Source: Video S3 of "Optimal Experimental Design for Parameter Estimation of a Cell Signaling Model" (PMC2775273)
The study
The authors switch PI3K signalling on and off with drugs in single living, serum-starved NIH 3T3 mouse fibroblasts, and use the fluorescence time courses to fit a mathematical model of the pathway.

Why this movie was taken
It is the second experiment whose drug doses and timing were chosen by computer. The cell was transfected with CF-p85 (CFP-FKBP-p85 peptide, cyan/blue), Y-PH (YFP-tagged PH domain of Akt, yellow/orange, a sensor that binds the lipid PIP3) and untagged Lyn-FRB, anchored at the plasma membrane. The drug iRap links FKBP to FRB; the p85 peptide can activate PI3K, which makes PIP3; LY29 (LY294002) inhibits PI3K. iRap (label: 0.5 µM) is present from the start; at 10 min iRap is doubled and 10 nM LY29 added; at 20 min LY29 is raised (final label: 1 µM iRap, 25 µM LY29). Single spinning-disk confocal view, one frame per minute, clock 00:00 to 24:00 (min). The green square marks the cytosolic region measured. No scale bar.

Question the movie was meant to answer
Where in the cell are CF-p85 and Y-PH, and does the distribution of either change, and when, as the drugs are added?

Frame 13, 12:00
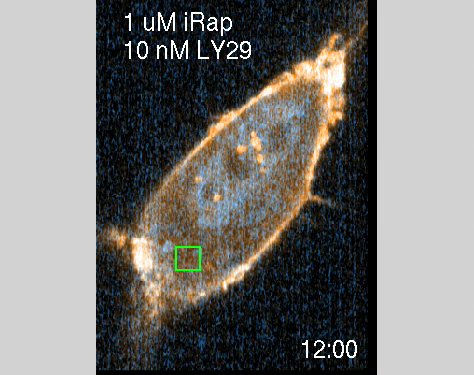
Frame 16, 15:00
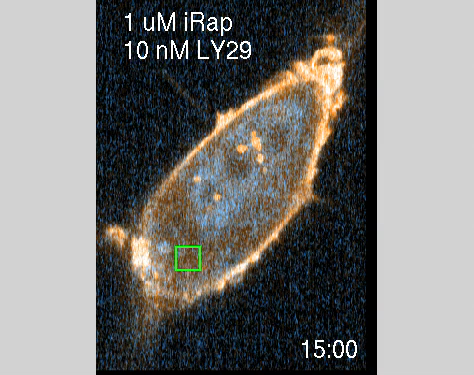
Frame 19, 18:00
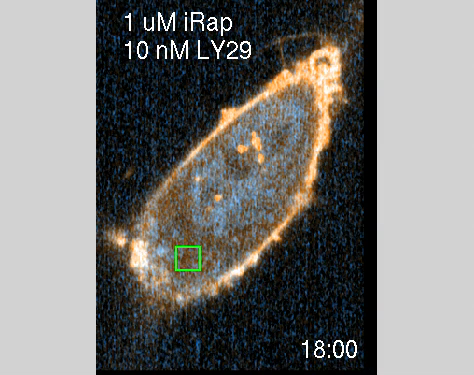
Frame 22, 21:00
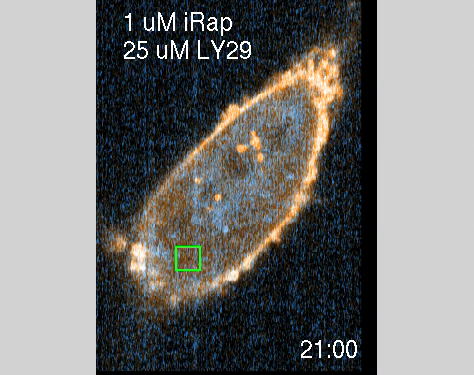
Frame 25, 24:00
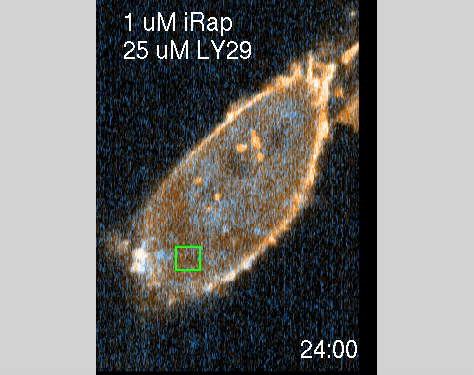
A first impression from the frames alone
Y-PH leaves the membrane slowly despite 25 µM LY29. Frames and notes: four minutes after the dose Y-PH still clearly outlines the cell and only about a fifth of the cytosolic loss has returned, although it took minutes of synthesis to build up. Established knowledge: the Akt PH domain also binds PI(3,4)P2, which 5-phosphatases make from PIP3. Inference: part of the late rim signal could be PI(3,4)P2, made during the long stimulation and cleared more slowly. Weak PTEN activity, sensor protection of the lipid, or slow drug mixing and entry are alternatives. A model reading Y-PH as PIP3 alone would assign this tail to the wrong rate.

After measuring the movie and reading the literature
Lipid sensor leaves membrane slowly after PI3K block
In the one cell filmed, the Akt-based lipid sensor comes off the cell edge over many minutes after a strong dose of PI3K inhibitor; the paper already plots and fits this, and the movie cannot say whether the delay reflects slow clearance of PIP3, a second lipid or something else.

What cannot be tested comes first: these movies contain no lipid-selective sensor, no matched early and late block and no drug-arrival marker, so the cause of the slow tail is open.

The tail itself is real in the one cell filmed. Cytosolic Y-PH falls from about 164 to 98 grey levels over 20 min and reaches 112 at 24:00. Five patches of that cell regain 25 +/- 6% of their loss; the nucleus regains 11%. Edge fits show the rim excess falling 23% between 20:00 and 24:00 (17% if width is included, with uneven steps), still far above the first frames. Rim saturation may hide some of the fall. I found no sign that repeated frames, focus or bleaching explains it.

The only other cell that can test it, in Video S1, also returns over minutes: 44% of the square's loss at 4 min and 67% at 9 min, with other patches faster but inflated by shrinkage. That makes 2 of 2 cells slow, with S3 about two-fold slower. Slow drug entry is not favoured, because in Video S2 LY29 given with iRap prevented Y-PH loss while CF-p85 moved in about two minutes; a rim was still visible there, so some residual synthesis is possible.

The paper already shows the trace. Fig 3D and 3E display the persistent rim and partial return, although the text says "rapid dissociation". Its single-lipid model puts the slow step in PH release, alpha = 0.11 +/- 0.03/min, with PIP3 loss poorly determined, phi = 1.80 +/- 1.95/min. Those rates alone predict 31% return at 4 min.

The reader's warning about rates is reasonable but not proved. In my refit, fast PH exchange with lipid loss at 0.15/min gives 133, the authors' rates 123 and a free fit 107, and the free fit prefers slow PH release. All overpredict S3 at 24:00. An earlier fit with a different sensor term preferred other rates, so the assignment depends on model form. I favour lipid clearance because a PI(3,4)P2-binding PH probe stays on membranes for about 90 ms, which makes minutes-long unbinding unlikely; that is inference.

PI(3,4)P2 remains possible. The same kind of recruitment makes it in COS-7 cells and PH-Akt binds it. The slower return after longer stimulation is the expected direction, but one cell against one cannot support it, and slow PIP3 clearance would do. Selective sensors with early and late inhibitor would decide.

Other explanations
Probabilities are for contributing and can overlap.

1. PI(3,4)P2 holds part of the late Y-PH, about 25%. The needed test (selective sensors) cannot be run. For: PH-Akt binds it, and Lyn11-FRB/FKBP-iSH2 recruitment makes a lagging PI(3,4)P2 pool in COS-7 (PMC6400549); S3 was stimulated for 20 min before the block, S1 for 10 min, and S3 is slower. Against: one cell against one, with S1 distorted by shrinkage; in serum-grown cells PI(3,4)P2 was already falling within 4 min of a PI3K inhibitor; one lipid suffices approximately.

2. Slow PH release, the authors' fit (alpha = 0.11/min). For: it fits better than fast exchange. Against: a PI(3,4)P2-binding PH probe in PMC6400549 stays on the membrane for about 90 ms; Akt PH was not measured there. About 5% as literal unbinding; sensor shielding or rebinding about 20%.

3. Slow LY29 mixing or entry, about 15%. For: drug added without perfusion marker. Against: in S2 LY29 (8.7 uM) given with iRap prevented cytosolic Y-PH loss while CF-p85 moved in about 2 min; S1 rises in the first minute. S2 is one cell and a different addition.

4. Incomplete inhibition, about 10%. For: S2 keeps a visible rim under 8.7 uM LY29. Against: cytosolic Y-PH there stays near its start.

5. Bleaching, focus or display, about 5%. Saturation blunts the rim fall, but the cytosolic patches used, mostly unsaturated, agree.

6. Cell-to-cell difference in expression or lipid excess explains S3 being slower than S1: likely, untested.

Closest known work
Nearest: PMC2775273 (source, opened). Same trace, plotted and fitted with one lipid; it does not comment on the slow tail or offer another lipid. Nothing is left as a new observation; what remains is a caution that alpha may not be PH unbinding.

PMC6400549 (opened in passages): same recruitment principle (Lyn11-FRB with FKBP-iSH2) makes PIP3 and then lagging PI(3,4)P2; PH-Akt detects both; GDC-0941 for 20 min depletes PI(3,4)P2, with decline apparent within 4 min. Differs: COS-7, HeLa and other cells, selective sensors, inhibitor test in serum-grown cells and not after long recruitment.

PMC6599160 (review, opened in passages): Akt engages PIP3 or PI(3,4)P2, and its inactivation is limited by membrane dissociation. No comparable sensor kinetics seen there.

PMC12293965 (opened in passages): Akt PH, specifically Akt2, can also bind PI(3,4)P2. PMC5678281 (abstract only): PTEN and INPP4B clear PI(3,4)P2. Searches for inhibitor kinetics of Akt PH in NIH 3T3 found no direct match among open papers; this does not show there is none.

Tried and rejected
Recovering clipped rim intensity from the green channel failed: clipping preceded the colour map. Mask-layer and sector rim averages were confounded by changing cell width and corner tangles, so I used clip-tolerant edge fits. A first joint fit was stopped early and had a different form (best 58 with sensor depletion of a free-lipid pool, lipid loss 0.18/min and release 0.23/min, so the rate assignment depends on the model form); a check uses the paper's form. The S2 background box in a check fell on the grey border; those S2 background-subtracted numbers were discarded. Taking S1's faster recovery at face value was rejected because the cell shrinks and its CFP also rises.

